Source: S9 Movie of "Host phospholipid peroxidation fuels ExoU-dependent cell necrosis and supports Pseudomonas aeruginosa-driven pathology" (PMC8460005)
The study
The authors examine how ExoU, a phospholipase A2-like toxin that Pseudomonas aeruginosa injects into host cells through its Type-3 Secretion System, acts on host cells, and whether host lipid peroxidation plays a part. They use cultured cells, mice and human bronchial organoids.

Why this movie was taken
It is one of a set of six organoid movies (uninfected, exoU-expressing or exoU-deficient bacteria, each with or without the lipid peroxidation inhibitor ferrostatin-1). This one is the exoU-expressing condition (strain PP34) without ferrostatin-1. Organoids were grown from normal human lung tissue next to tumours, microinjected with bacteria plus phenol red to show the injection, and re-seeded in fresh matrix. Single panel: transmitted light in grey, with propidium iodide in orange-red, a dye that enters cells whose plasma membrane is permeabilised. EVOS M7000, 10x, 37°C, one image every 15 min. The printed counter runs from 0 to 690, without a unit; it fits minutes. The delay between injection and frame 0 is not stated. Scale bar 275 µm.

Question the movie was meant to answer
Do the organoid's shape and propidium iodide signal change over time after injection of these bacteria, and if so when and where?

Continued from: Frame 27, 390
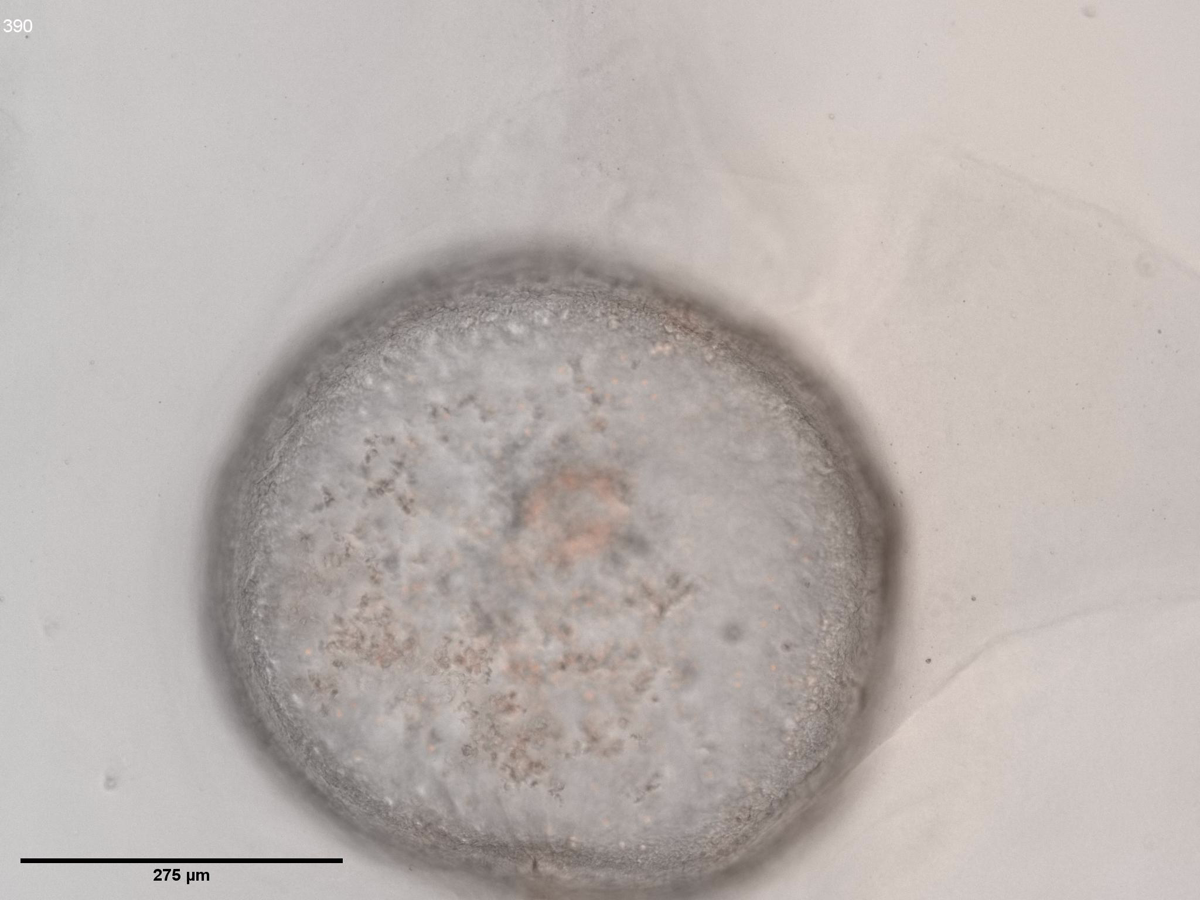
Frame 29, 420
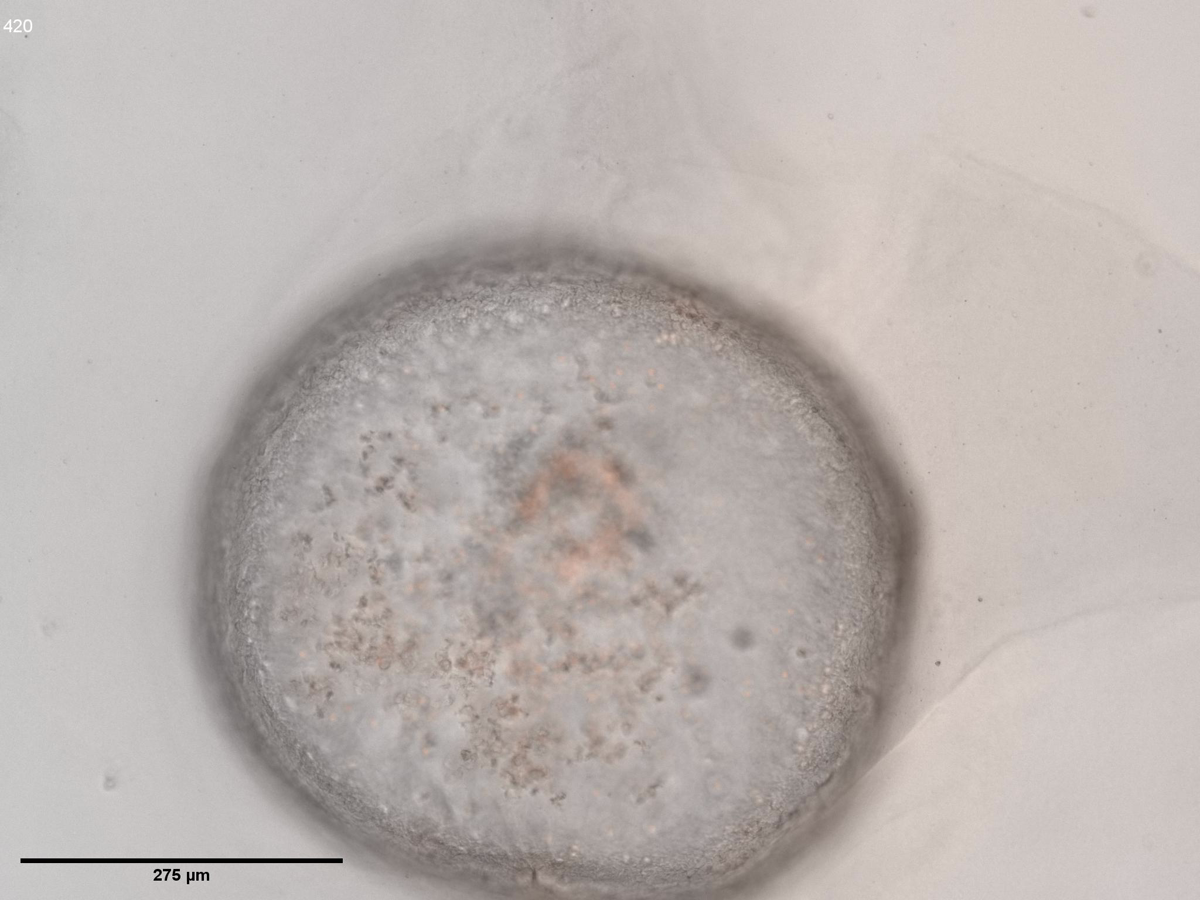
The epithelium is still gaining fluid faster than it loses it, so the barrier holds as injury over the lumen extends. The cyst widens by about 4%, to roughly 620 µm, at a nearly even pace through both 15-minute steps, and nearby matrix specks again move outward. If expansion is equal in all directions, it holds roughly half as much volume again as at clock 300, so cells in the wall are probably stretched considerably.

The propidium iodide ring widens by about a quarter or more and becomes brighter and more patchy, its summed signal rising by about three quarters, with dark clumps along its edge. Additional nuclei are therefore becoming accessible around an older damaged patch. ExoU acting on neighbouring cells would fit, as would stretch-induced rupture. Dead material spreading apart could widen the ring but would not by itself add this much signal. Elsewhere, labelling remains punctate and most of the wall excludes the dye, so any lethal permeabilisation is still local.

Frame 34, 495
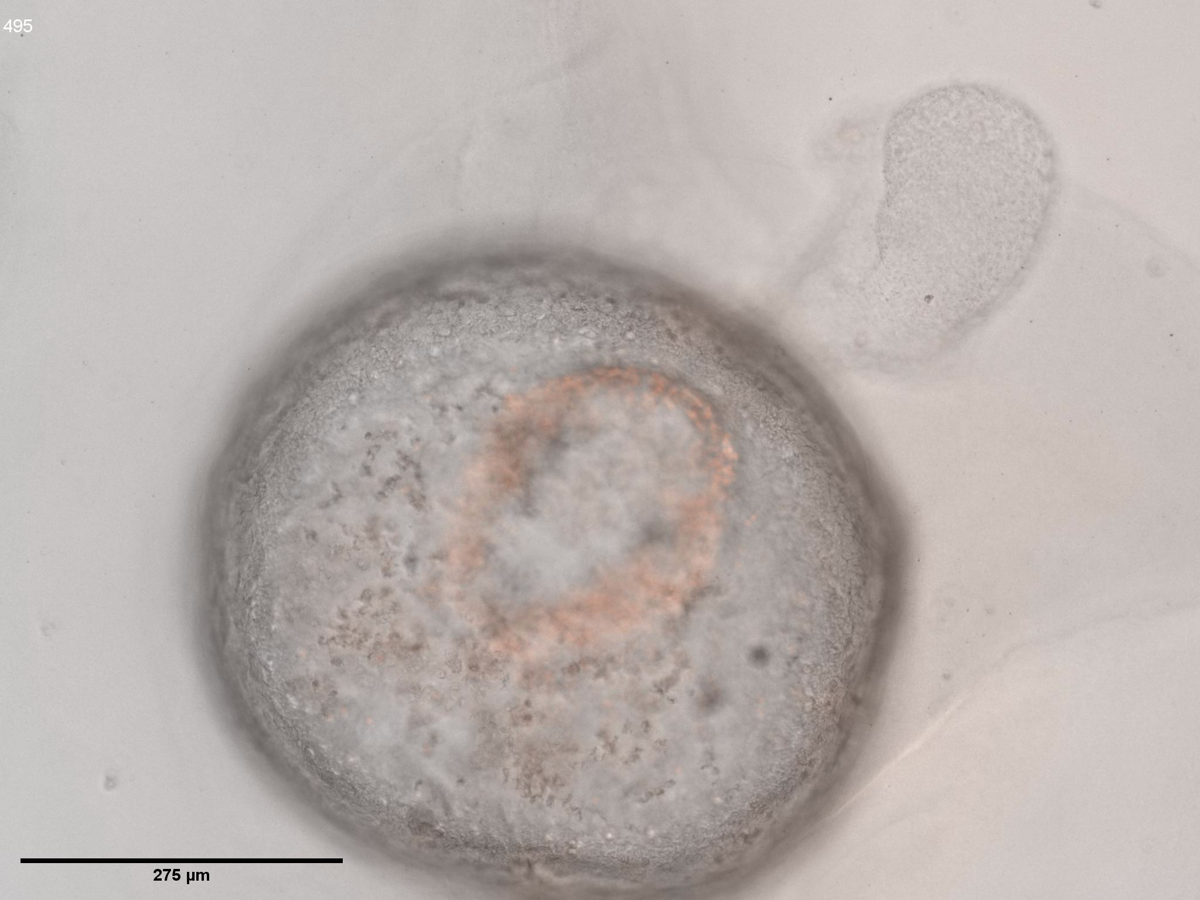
Cell death is now advancing through the epithelium as an outward front. The propidium iodide ring more than doubles in span, from about 110 to 250 µm, adding roughly 1 µm per minute on each side, and crisp individual nuclei now line part of its leading edge. On its lower and far sides the front moves several times faster than the wall texture around it, so new cells are being permeabilised rather than old ones carried outward. ExoU injected by bacteria spreading along the apical surface would fit, with dying neighbours passing on damage as another possibility. The pale centre may have held cells that died earlier and have since detached or lost stainable nucleic acid; a hole in a dead patch would look similar.

Swelling also ends: the cyst peaks around clock 450–465 at roughly 635 µm, then narrows by about 5%, so fluid loss now exceeds entry. At the peak, a granular mass appears in the nearby matrix. It grows through the interval, and by 495 its faint margins run back to the cyst's flank. This timing suggests that the pressurised lumen has breached and is pushing out its contents, probably with bacteria, although bacteria left outside at injection could also grow there.

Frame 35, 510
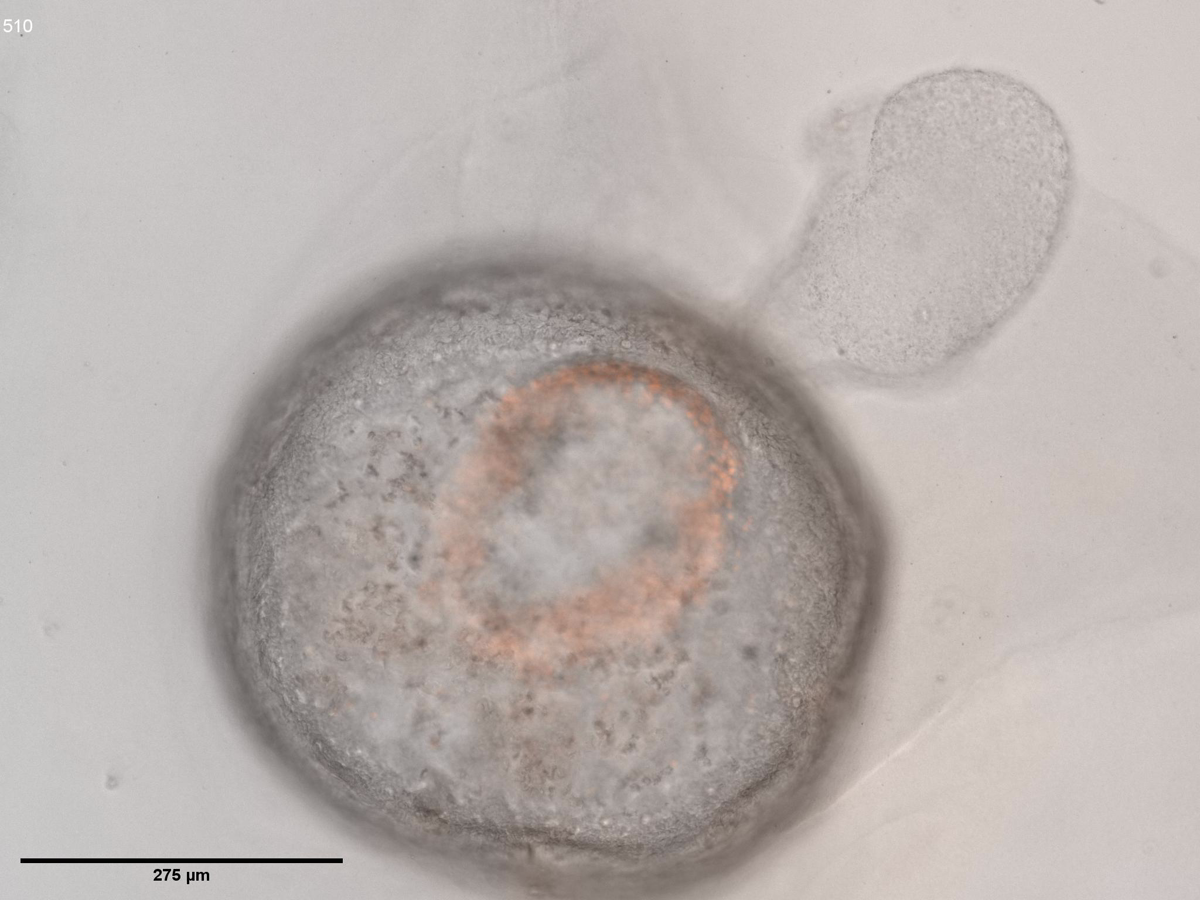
The cyst is now deflating quickly, so its barrier has probably failed at one point while most of its wall still excludes propidium iodide. Its width falls by about 4%, to roughly 575 µm, in 15 minutes, faster than the 3% of the previous step. If shrinkage is equal in all directions, that is about 12% of its volume.

Over the same step, the granular mass fills out and the faint margins linking it to the cyst's flank become a broad, filled neck. This strengthens the case for luminal contents, probably with bacteria, being pushed out by the pressurised lumen. Outside growth alone would not explain the simultaneous deflation. The mass takes up almost no dye, so it is not mainly dead cells. The breach may lie at the needle track or another weak spot, since the labelled ring does not visibly reach it.

The propidium iodide ring gains only about 10 µm, although nuclei on its leading edge brighten and a few label just beyond it. Wall recoil could be masking part of the front's advance.

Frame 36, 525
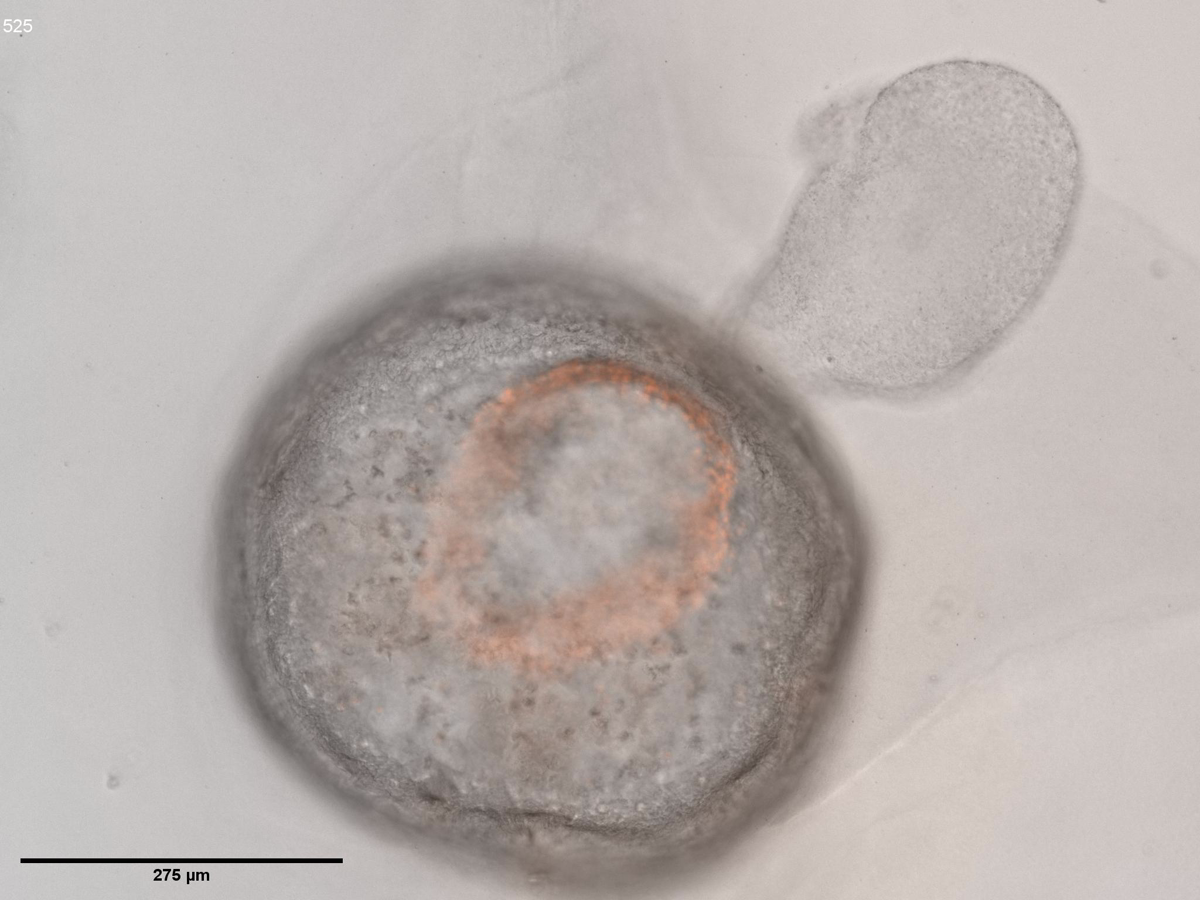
The cyst keeps draining at about the same rate while death still spreads through the epithelium. Its width falls by another 4–5%, to about 550 µm, or roughly 13% of its volume if shrinkage is equal in all directions. The breach has therefore not resealed, and secretion cannot keep up. Creases deepen in the lower wall and along the flank as the stretched epithelium recoils and loses tension.

The granular mass enlarges only modestly and stays joined to the flank, still almost without propidium iodide. Its growth seems too small to hold all the lost fluid; the matrix probably lets liquid soak away while retaining bacteria and mucus, although fluid may also leave elsewhere.

The propidium iodide ring holds or slightly gains span, to about 260 µm, on this shrinking wall, so it now occupies more of the epithelium. This supports recoil masking the front's advance at clock 510. Brighter nuclei form a more continuous leading edge, consistent with ExoU permeabilising neighbouring cells; compaction of labelled cells could contribute.

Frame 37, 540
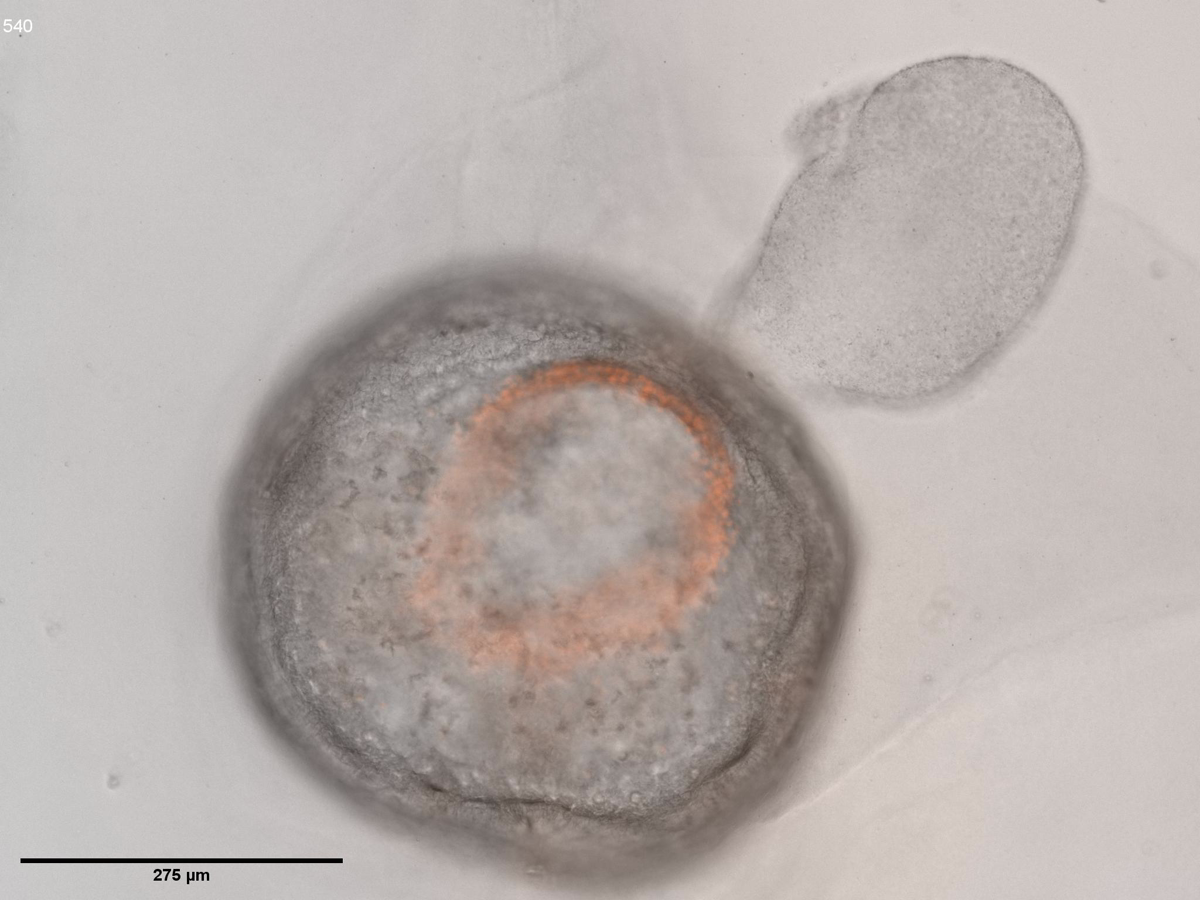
The cyst is still draining, but more slowly, as would be expected if the leak is relieving the pressure that drives it. Its width falls by about 3%, to roughly 535 µm, or about 9% of its volume if shrinkage is equal in all directions, compared with about 13% in the previous step. The wall is going slack: a crease lengthens along the flank below the neck and the outline there becomes angular, so the stretched epithelium now buckles rather than recoiling smoothly. The granular mass outside gains only a few micrometres, so little solid material is probably still passing through the breach.

Propidium iodide brightens along the rim nearest the neck, where separate nuclei merge into a thicker band, while the ring gains at most about 10 µm in span. More nuclei are probably becoming accessible there, consistent with ExoU activity, but the contracting wall could also crowd already dead cells together. Beyond the rim most of the epithelium still excludes the dye, so cells are creasing before they lose membrane integrity.

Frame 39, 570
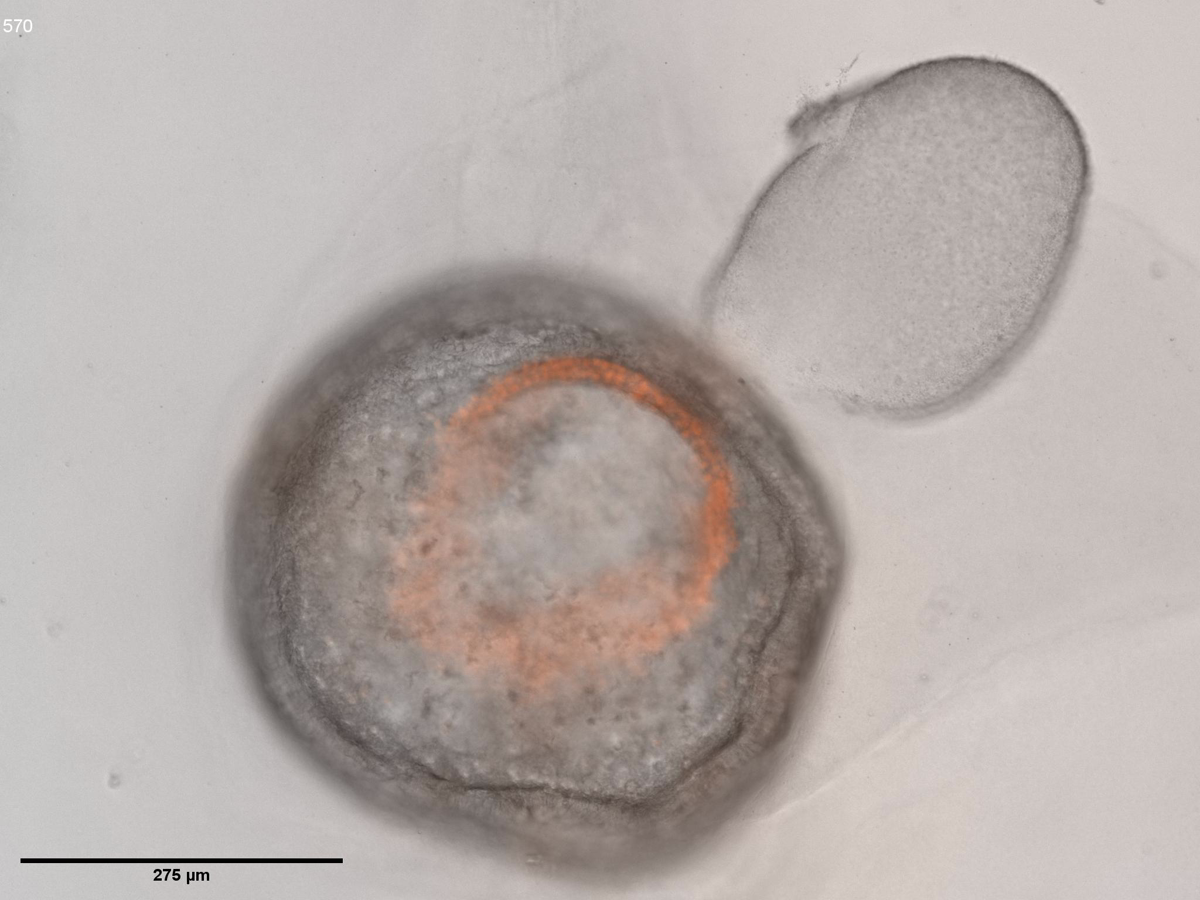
Draining is tapering off while death still creeps through the epithelium. The cyst narrows by about 3% over 30 minutes, to roughly 525 µm, about half the rate of the previous step, so the lumen has probably lost most of its driving pressure. The slack flank folds into a sharper corner and its inner crease lengthens, although the cells there still exclude propidium iodide.

The ring gains about 15 µm in span, almost all on the side away from the neck, as a diffuse, partly defocused margin. Near the neck its outer edge stays put but brightens into a smoother, denser band. Outward gain on a shrinking wall fits continued ExoU permeabilisation on the far side, while crowding of dead cells could explain much of the band.

Outside, the granular mass broadens toward its base and develops a darker border against the matrix. Bacteria may be multiplying or gathering there, where oxygen and nutrients are probably richer; compaction or a focus change could look similar. It still takes up almost no dye.

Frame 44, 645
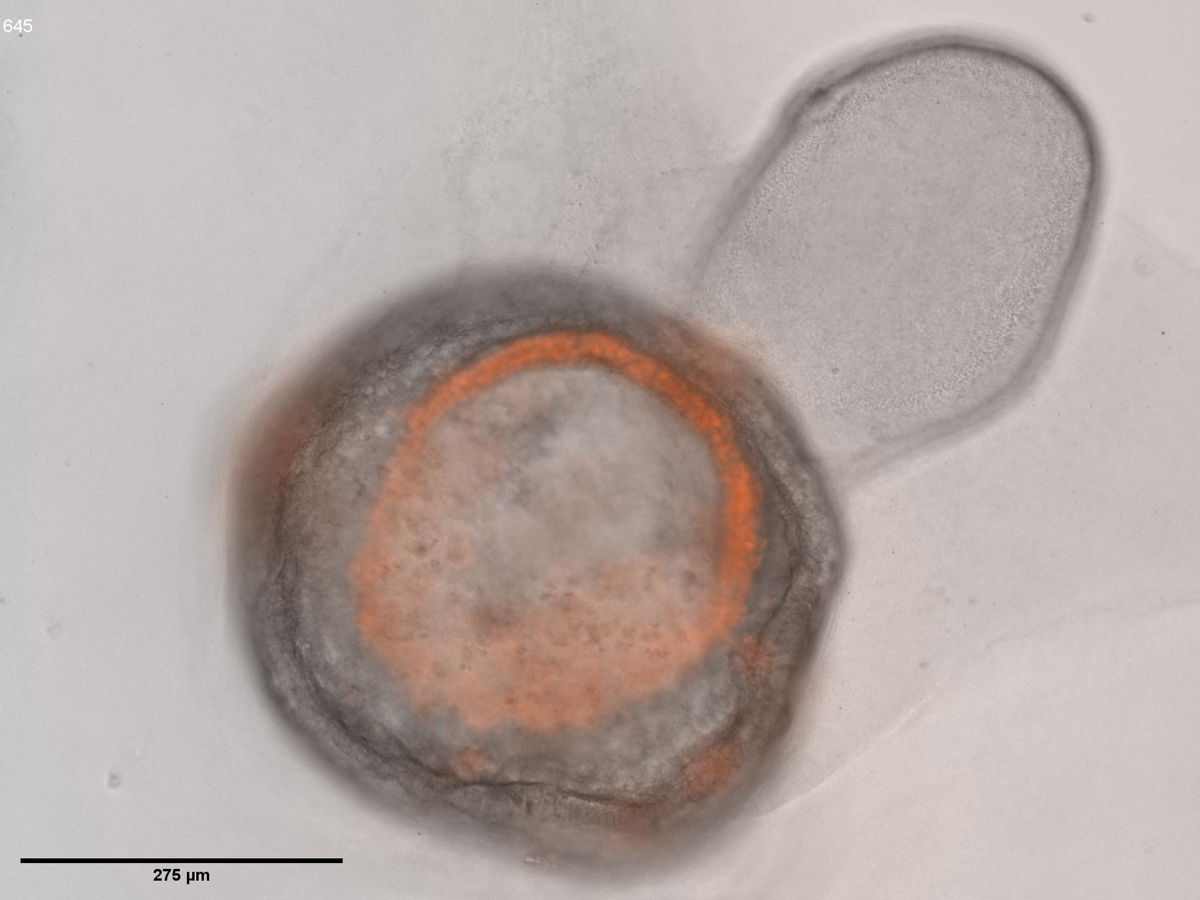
Death now spreads across the far and lower epithelium and begins at separate sites, while the cyst has almost stopped draining, at about 520–525 µm. The propidium iodide ring gains roughly 60 µm in span, to about 345 µm. Because the cyst's width is nearly steady, the crowding I offered at clock 570 cannot explain this growth. On the far and lower sides the front crosses wall whose texture hardly moves, at about 0.5 µm per minute, slower than during the burst before clock 495. Near the neck the rim also moves outward, but its texture moves most of the way with it. Much of the gain there is dead or dying wall sliding outward, perhaps around an opening, and less of it is new death.

New labelled patches appear well beyond the ring: first on the far flank and beside the neck, then along the creased lower wall. Bacteria probably reached these cells separately and injected ExoU there, although folding could have damaged some of them. Much of the wall between the patches still excludes dye.

The granular mass keeps enlarging, its border thickens and its base spreads along the flank, with little further narrowing of the cyst. This favours bacterial growth outside over continued expulsion, though slow seepage or swelling of the mass remains possible.

